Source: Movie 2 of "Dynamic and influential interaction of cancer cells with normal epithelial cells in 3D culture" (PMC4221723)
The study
The authors embed the human breast cancer cell line MDA-MB-231 in a reconstituted basement membrane gel (Geltrex), alone or mixed with non-cancerous epithelial cells, and follow live cells by time-lapse spinning disc confocal microscopy.

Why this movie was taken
It is one of the basic descriptions of the cancer cells cultured on their own in the gel, with no epithelial cells and no drug added. All cells carry GFP (green), introduced by lentivirus, which labels the cells and is not an activity reporter. There is one panel, a single optical plane with no Z-stack, so cells can go in and out of focus. The caption gives one image per minute for 14 h 53 min; the printed clock (h:min:s) runs from 0:00:00 to 14:58:00, and only about half of the file's frames are distinct. Time zero is taken as the start of filming, not of culture. Scale bar 70 µm.

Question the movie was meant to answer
What shapes do individual MDA-MB-231 cells have in a 3D gel, and how do their shape, position and arrangement relative to one another behave over hours?

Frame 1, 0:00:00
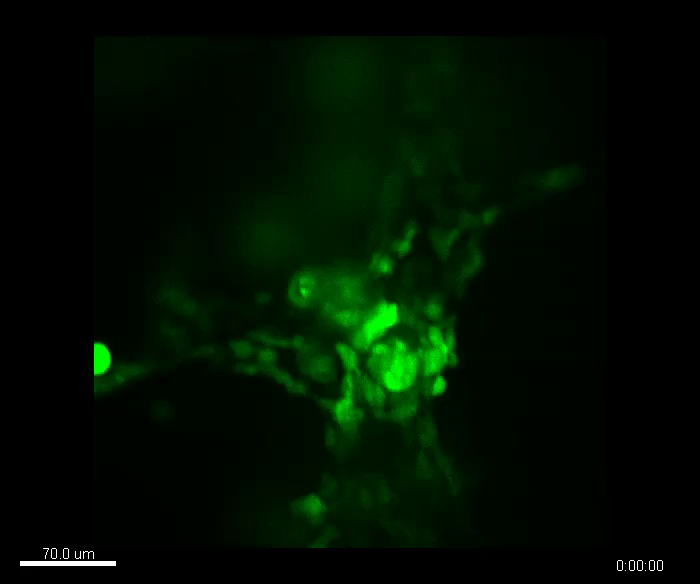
MDA-MB-231 cells are mesenchymal-like, triple-negative breast cancer cells that make little E-cadherin, so their contacts tend to be loose and easily remodelled. Geltrex surrounds them with laminin, collagen IV and other basement membrane components, which they grip through integrins. In other 3D work, these cells move either as elongated cells that pull on matrix and often cut it with proteases, or as rounded cells driven by cortical actomyosin contraction; in dense collagen they shift toward the rounded form (PMC11327030). With no epithelial partners or drug, the movie asks which shapes they adopt here, and whether shape, position and neighbours persist.

The cells are already organised when filming starts: spindle-shaped cells line up end to end in cords that converge on a crowded node, leaving cell-poor gel between them. Traction on the gel, with cells following the aligned matrix, probably built this network, although its assembly was not filmed. Rounded cells coexist with the spindles, including a compact cluster about 35 µm across within the node and a lone, bright sphere beside one cord, partly outside the field. One rounded profile encloses a bright body, which could be a vacuolated cell, an engulfed cell or overlapping cells. GFP brightness reflects expression level, cell thickness and focus, not activity. Motility cannot yet be judged.

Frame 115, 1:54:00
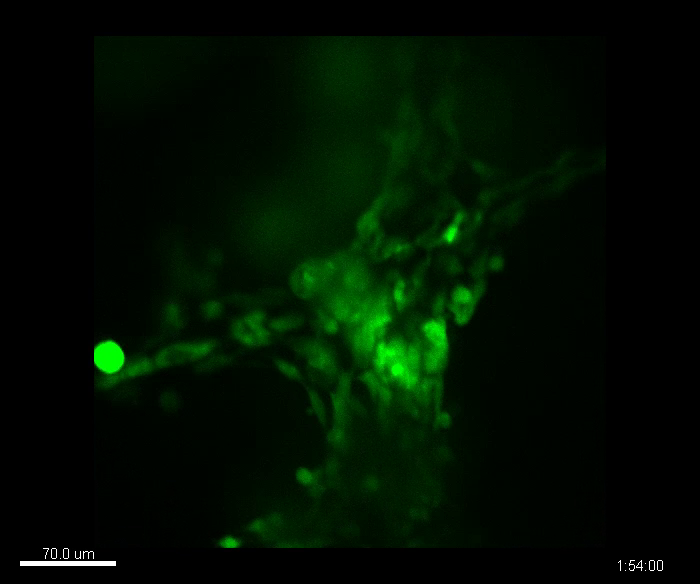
The MDA-MB-231 cells keep the node and its cords in place over nearly two hours while remodelling the arrangement within them. Spindles and small rounded cells shift along the cords and change neighbours, which fits the expected loose, easily broken adhesions. At the tip of the lower strand a tapered cell moves about 15 µm outward after 0:58, then is round by 1:10 and largely stops, as expected if it gave up its matrix grip. A bright cell further out travels roughly 25 µm outward in the last hour, about 0.4 µm/min, probably crawling by integrin-based traction.

The compact cluster stays smoothly rounded until about 0:56, then loses its outline and becomes irregular by 1:36, as spindles line up beneath the node along its lower strand. Its cells may be loosening and elongating, though rotation or movement out of this single plane could look similar.

Not every cell changes form. The lone sphere keeps its shape while its leading edge advances about 10 µm toward the node, perhaps carried by cord tension. The rounded profile persists with its inner body, now fainter, making chance overlap of passing cells less likely.

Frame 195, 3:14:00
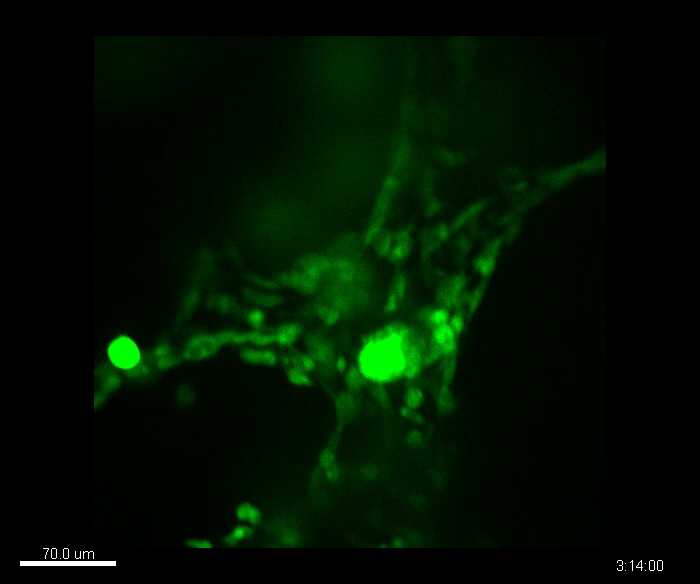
The MDA-MB-231 cells keep the node but sharply change shape and packing within it. A bright, elongated body that has lain in the node since filming began shortens and thickens from about 2:34, becoming a very bright sphere about 30 µm across by 2:52. It brightens smoothly over these minutes instead of appearing at once, so release of matrix grip followed by actomyosin compaction, by one large cell or a tight cluster, fits better than a separate body rising into the plane, although saturation prevents a proper test. Mitotic rounding is possible, though no division is seen. The body then shifts roughly 15 µm toward the node's lower edge, and by 3:14 its outline is uneven.

Around it, spindles line up in files along the cord toward the lone sphere and along the node's opposite free edge, which becomes smoother and more concave, as expected if cells there pull collectively. The lone sphere moves about 10 µm further nodeward while staying nearly round, and a dim round body in the cell-poor gel beneath the cord drifts the same way, so passive transport with the gel remains plausible. The profile with the inner body loses its identity as elongated cells extend from that region, leaving its nature unresolved.

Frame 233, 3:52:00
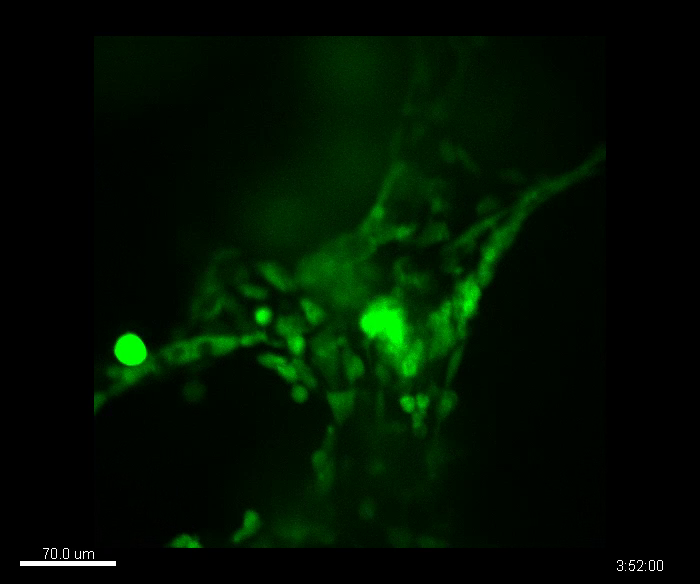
The MDA-MB-231 cells keep pulling and reshuffling within a stable node, and the very bright body turns back. It moves about 25 µm into the node, most of it by 3:28 at roughly 1.2 µm/min, staying compact until about 3:32, then becoming lobed and trailing toward the lower edge by 3:52. No paired daughters appear, which weakens mitotic rounding. Its size and lobes favour a tight cluster loosening, or one large cell re-spreading, though saturation hides internal borders and drift out of the plane could also reshape it.

Along the concave free edge, cells pack into a denser, smoother file leading into the outgoing cord, consistent with shared tension. Below the node, one cell becomes triangular, as if pulled at several anchors, while its thin link to the lower strand is lost from view. Small rounded cells nearby regroup. On the opposite cord, parallel spindles give way near the node to shorter, separate cells, so alignment is temporary; one cell at the file's end rounds and stands clear in the gel by 3:52. The lone sphere creeps another 5 µm nodeward, still round.

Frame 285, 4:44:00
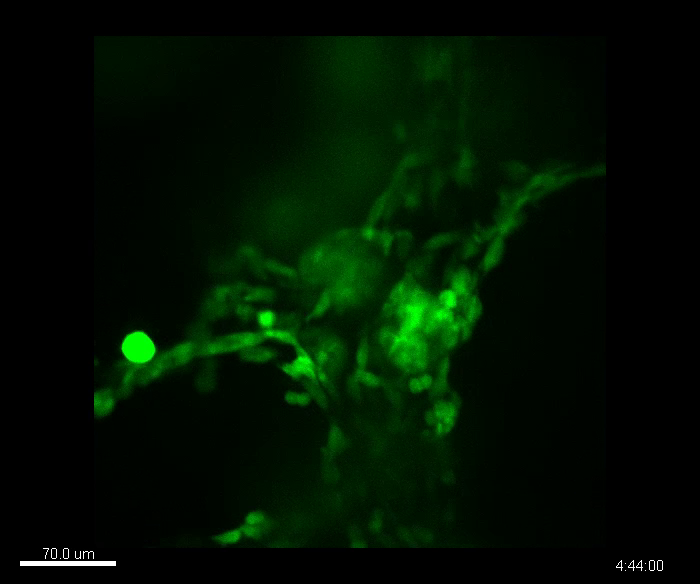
The MDA-MB-231 cells reverse part of the alignment they had built, and one of them divides. The round cell standing alone in the gel below the node stays round, about 13 µm wide, then elongates at 4:24, pinches by 4:26 and is two touching bodies by 4:28. No neighbour reaches it, both products are dimmer than the parent, and their combined GFP matches the parent's within about 10%. That is strong evidence for cytokinesis after at least half an hour of rounding, although chromosomes are unlabelled. In 3D collagen most of these cells round up to divide, while over a quarter stay elongated (PMC4872764).

From about 4:00 the smooth file along the node's concave edge breaks up: its cells shorten and round, some protrude, and a gap opens toward the outgoing cord. By 4:44 they form a lumpy, outward-bulging cluster, while the thinner cord bows inward, as if local tension had fallen.

The very bright body becomes compact again, then from 4:28 dims and broadens into a grainy mass that merges with these cells. This favours a multicellular cluster, although a bright cell leaving the plane could unmask cells around it. The opposite edge does the reverse, as spindles join the lone sphere's cord in a continuous curved file toward the lower strand, and the triangular cell moves about 25 µm down that strand. The lone sphere creeps another 6 µm.

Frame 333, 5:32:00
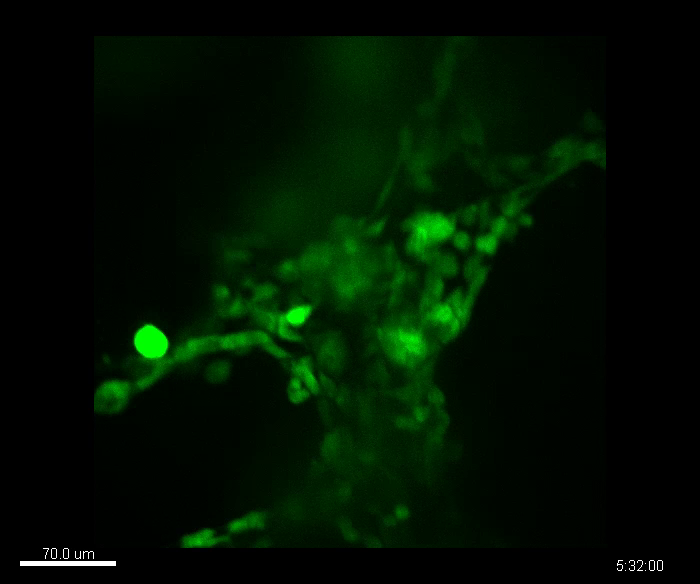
The MDA-MB-231 cells break up the crowded mass and rebuild the node's free edge. By 5:08 the grainy mass has separated into an upper and a lower group, which settles it as multicellular. From about 5:16 edge cells re-form a smooth, concave file, suggesting renewed anchorage and tension. At the file's top, rounded cells collect where spindles had fed the outgoing cord; one bright cell appears to climb there at roughly 1 µm/min, probably crawling over its neighbours or matrix.

Near the lone sphere's cord, a small bright cell moves about 23 µm inward, stays rounded until 5:24, then becomes pointed, as if regaining polarity. The sphere advances about 10 µm, and a cell beneath the cord shifts similarly, supporting shared passive transport.

A bright cluster about 30 µm wide appears between 5:24 and 5:32, probably entering the plane. The two daughters stay pressed together as a two-lobed body to about 5:04 and share one outline by 5:16, before other cells join them at 5:28; tight packing of sisters explains this without undoing the division. Beneath the mass, a round body already two-lobed at 4:44 has parted into two by 4:48, about 14 µm apart, a possible second division, though two cells leaving the mass together would look the same.

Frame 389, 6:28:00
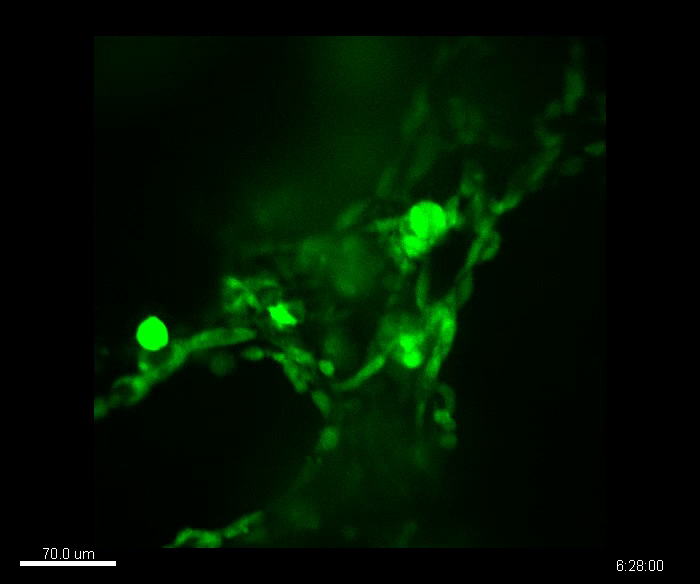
The MDA-MB-231 cells sort into compact clusters joined by thin strands, turning the crowded node into a more open mesh. Rounded cells between the upper cluster and the free edge give way to spindles from about 6:00, and a cell-poor gap opens between them. Many probably re-elongated along tensioned matrix, though some may have left the plane. From the lower cluster, slender cells stretch across to the opposite edge, forming a bridge roughly 50 µm long by 6:20.

The bright upper cluster persists, irregular until about 6:08, then shows a smooth sphere about 27 µm across by 6:20, with smaller cells beneath. Contractile compaction is plausible, but so is a bright cell entering the plane.

Near the lone sphere, the curved file breaks by 6:28, leaving a blunt cord end. The sphere stops creeping nodeward and shifts about 6 µm across the cord; the cell beneath moves similarly while a distant lower cord stays put, favouring local tension over stage drift.

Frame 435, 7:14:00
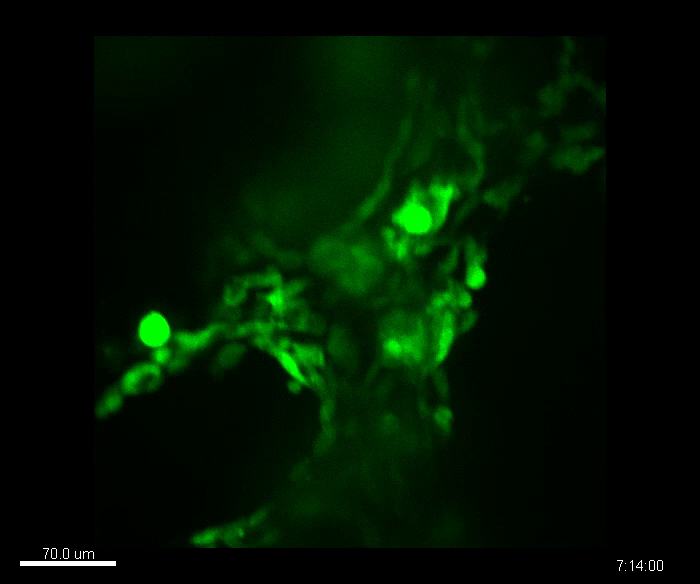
The MDA-MB-231 cells shift their connections from one side of the node to the other. The bridge from the lower cluster thins within eight minutes to a faint strand, and the cluster rounds up, as if those cells retracted, though leaving the plane is possible. The free-edge file also breaks: from 6:36 its spindles shorten and separate, and by 7:14 the outgoing cord is mostly loose, dim clumps. One bright cell stays near the break, then edges about 15 µm outward after 7:00 with a rounded body and trailing extension, probably crawling.

Meanwhile, the blunt cord near the lone sphere rejoins the node. Beside it, cells curve around a small cell-poor gap by 6:52, then close it as parallel spindles by 7:14, consistent with renewed tension. Above the node, separate spindles align into a long thin strand.

The upper cluster turns irregular at 6:36, but a sphere about 20 µm wide remains distinct from its elongated neighbours, making compaction of the whole cluster less likely. The lone sphere barely moves.

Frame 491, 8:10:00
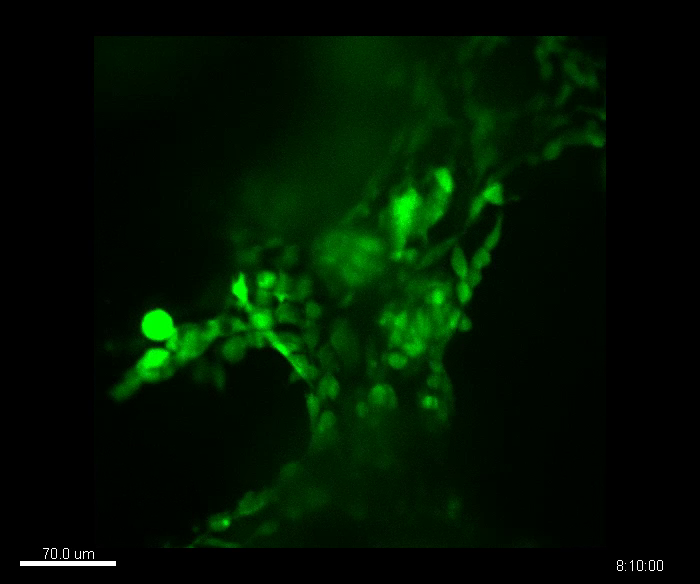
The MDA-MB-231 cells swing their alignment back to the free edge while the side facing the lone sphere rounds up. Along the broken free edge, rounded cells gather as a beaded row by 7:52, then taper into a nearly continuous, pointed file toward the outgoing cord by 8:10, consistent with new matrix anchors and returning tension.

On the opposite side, parallel spindles hold until about 8:00, then mostly give way within ten minutes to small rounded cells, though one bright spindle still lines the edge. Many have probably dropped adhesions and contracted, but focus drift could contribute.

The upper cluster's sphere loses its outline by 7:42 and becomes a tapered body by 7:52, favouring a rounded cell re-spreading. The lower cluster loosens into distinct small cells.

Beneath the lone sphere, the cord's outer cells move about 15 µm nodeward while the sphere shifts only 5 µm, so its coupling to the cord looks weak.

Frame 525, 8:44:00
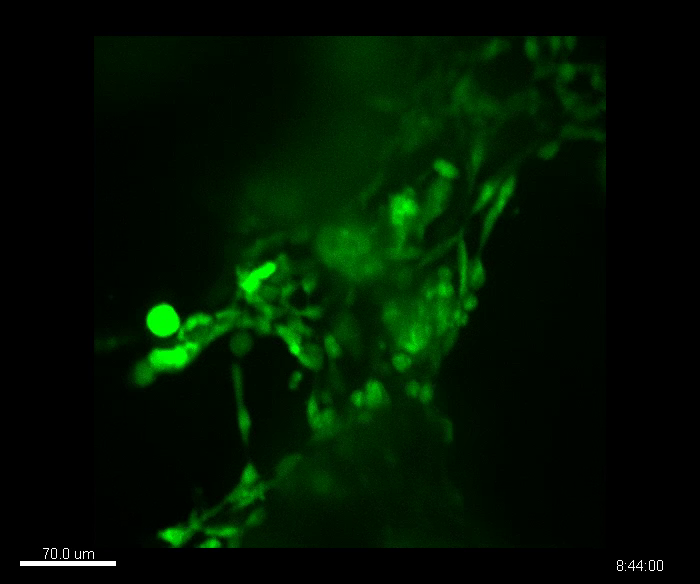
One MDA-MB-231 cell leaves the lone sphere's cord and crosses the cell-poor gap toward the lower strand, the clearest single-cell migration so far. Its body advances about 35 µm at roughly 1 µm/min, slowing somewhat, while a long process trails behind. This fits elongated, integrin-based crawling, though any protease use is invisible. By 8:44 a strand cell forms a peak facing its tip, almost closing the gap, as if both pull on the matrix between them.

The node's nearby concave edge fails as this link grows: its file thins by 8:28, then opens between 8:28 and 8:32, stranding a small body between separated ends. Local tension probably exceeded weak adhesions. The lower strand gains branched spindles.

On the free edge, beaded cells become slender, parallel spindles, strengthening the idea of re-anchorage. The cord's outer end retracts about 20 µm nodeward, while the sphere follows by only 5 µm, consistent with weak coupling.

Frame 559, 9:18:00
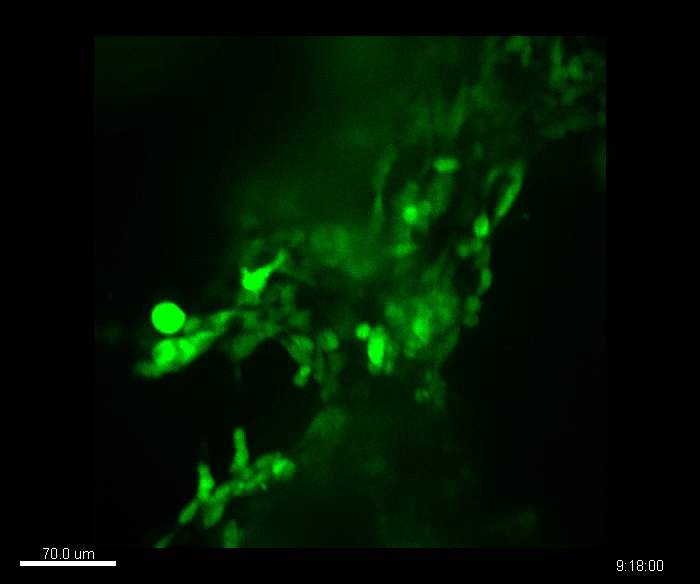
The crossing MDA-MB-231 cell finishes its migration by joining the lower strand. Its leading tip meets the strand's peak by 8:56, its rear retracts about 17 µm by 9:00, then follows at roughly 1.6 µm/min, leaving a shortened cell upright on the strand by 9:18. Front attachment, rapid rear release and slower contraction fit integrin adhesion with actomyosin pulling. Beneath the cord, the dim round body becomes triangular and points into the vacated gap, perhaps following matrix or a residue left along that path. A second strand cell rises from 9:08, so the gap still attracts protrusions.

The stranded body rejoins the node's side of the broken edge, while the strand's near end rounds up, keeping only a faint link to the node. A bright cluster moves about 30 µm inward, mostly after 8:56, perhaps because that side lost tension.

Along the free edge, spindles largely become beaded cells again by 9:18, so re-anchorage was temporary. The lone sphere barely moves.

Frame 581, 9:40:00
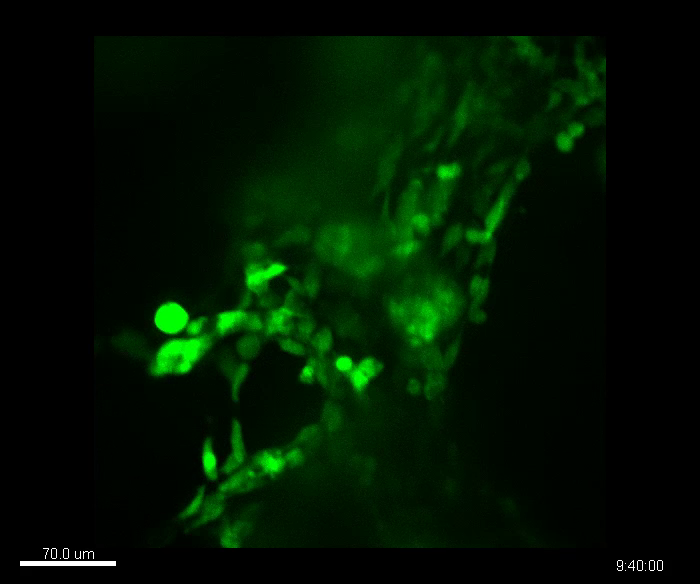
The MDA-MB-231 cells reconnect the lower strand to the node: from about 9:28 a chain of cells fills the faint link, closing the cell-poor gap inside an arc. On the node side the lone sphere's cord thickens into a continuous arch by 9:36, as expected if tension is shared again.

Across the gap, the body beneath the cord now resolves into a round cell and a separate tapered one, correcting my single-cell reading. The tapered cell's tip extends as the blunt upright cell opposite turns pointed by 9:32, narrowing the space from about 35 to 13 µm. They may be pulling on, and following, the same matrix. The second strand cell sheds its rear contact after 9:36, becoming a free spindle about 15 µm into the gap.

Along the free edge, beaded cells again form a slender file. Two rounded cells on the outgoing cord move outward and touch by 9:40; they were apart earlier, so this is not division. The lone sphere barely moves.

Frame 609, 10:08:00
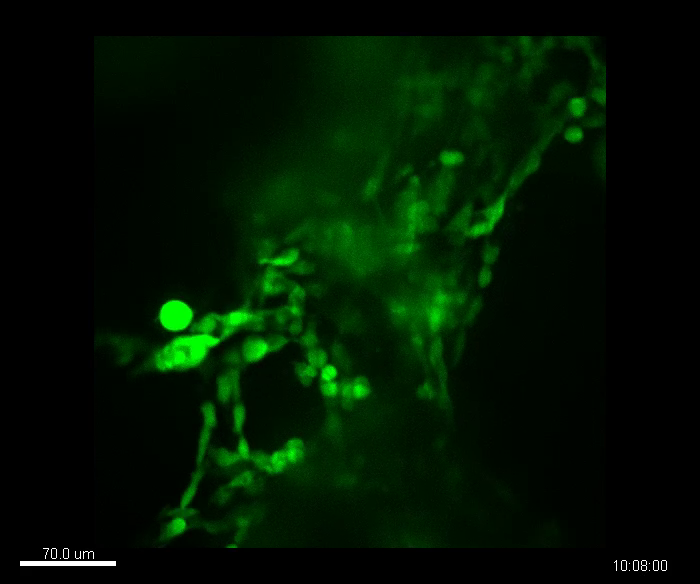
The facing MDA-MB-231 cells complete a crossing between the lone sphere's cord and the lower strand. Their tips meet around 9:48, then the upper cell's body appears to travel about 25 µm down the link by 10:08, roughly 1 µm/min, as the lower cell shortens. This supports pulling and crawling along one shared track. The free spindle extends backward and lines up with a strand spindle, forming a second thin link about 75 µm long.

As these links strengthen, the older arc fails: its link to the node fades between 9:54 and 10:08, while the strand's near end rounds into beads and the strand breaks up behind them. Load may have shifted to the crossing, though cells leaving the plane could contribute.

At the node's edge, a bright round cell elongates by 10:00 and is replaced by two touching bodies, possibly a division, though an arriving neighbour is equally plausible. On the outgoing cord, which tightens into a slender file, the touching cells separate to about 20 µm, so that contact was brief.

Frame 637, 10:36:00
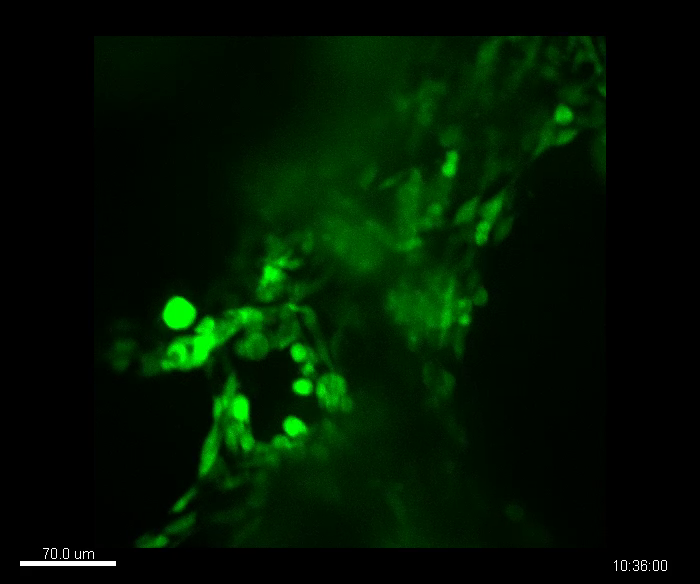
The MDA-MB-231 cells lose both crossings within half an hour, so links built by facing cells are as short-lived as the older arc. The second thin link snaps first: by 10:12 its spindle is replaced by separate, shorter bodies, as expected when anchors fail under tension. By 10:28 spindles again form a file to the lower strand. The main crossing widens until 10:22, then loses its connection near the lone sphere's cord by 10:28. Its cells shorten and collect on the strand side, one becoming bright and round by 10:32, consistent with adhesion release and contraction.

Across the gap, rounded cells and a neighbouring cluster shift about 10–15 µm inward, mostly between 10:16 and 10:22, narrowing the space. The lone sphere stays put, so this is local movement rather than stage drift. Slender processes then link the cord to that cluster, now a compact ball about 21 µm wide. The possible daughter pair looks like one cell by 10:16, weakening division.

The outgoing cord loosens into separate spindles by 10:36, so its tightening was temporary.

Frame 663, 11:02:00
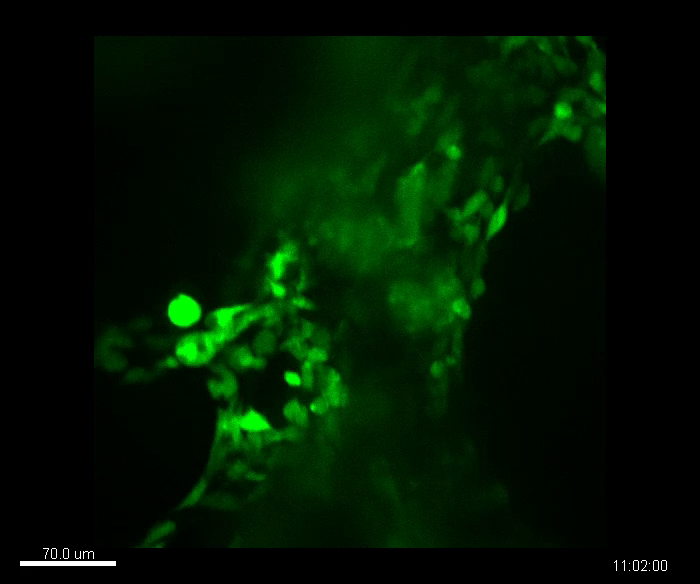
The MDA-MB-231 cells now close around the gap from several sides, shrinking its height from about 55 to 33 µm, instead of throwing single links across it. The bright, rounded strand cell re-polarises. It moves about 11 µm by 10:48 (0.9 µm/min), then slows as it becomes a wedge by 10:52–10:58, its tip pointing along the lower rim. New adhesions at one end would explain this, so its rounding was a temporary release of grip.

On the opposite rim, the compact ball loosens from 10:44 into separate cells, and the slender processes reaching it give way to a chain of small cells. It was therefore a cluster, probably spreading under uneven pull, although focus shifts could contribute. The strand's outer spindles shorten, then re-form a smooth concave edge by 10:58, consistent with shared tension.

Meanwhile the original crowded node loses its sharp cells: bright streaks still lie in it at 10:36, but by 10:50 most of it is a dim, diffuse mass. Its cells have moved out of the plane or dispersed, so the in-focus crowd is now the ring around this gap. On the lone sphere's cord, a rounded knob tapers nodeward. The sphere creeps only about 4 µm.

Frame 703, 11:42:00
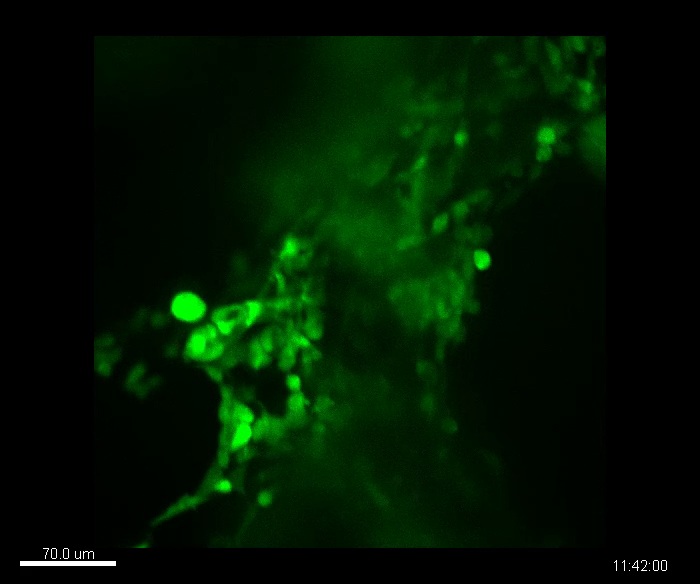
The MDA-MB-231 cells now seal the open side of the gap rather than filling it. Rounded cells between the lone sphere's cord and the lower strand resolve into a small body and a slender spindle by 11:16, then merge into a smooth concave file by 11:36, restoring the link lost around 10:28. The bright wedge broadens along the rim, retracts after 11:16 and realigns with this file by 11:36, as if tension guided its polarity. The gap stays about 30 µm high, so closure has stalled.

From 11:22 a spindle beneath the strand travels inward at about 1.6 µm/min and rounds by 11:42, probably releasing its grip as it slows. On the free edge, a bright spindle rounds by 11:08, pauses, then slides about 19 µm after 11:22 while still round. Amoeboid movement or passive pulling would fit; mitosis remains possible, though no division appears. In the cord, bright cells border a second slot-like dark space, favouring cells surrounding a space over a vacuole there.

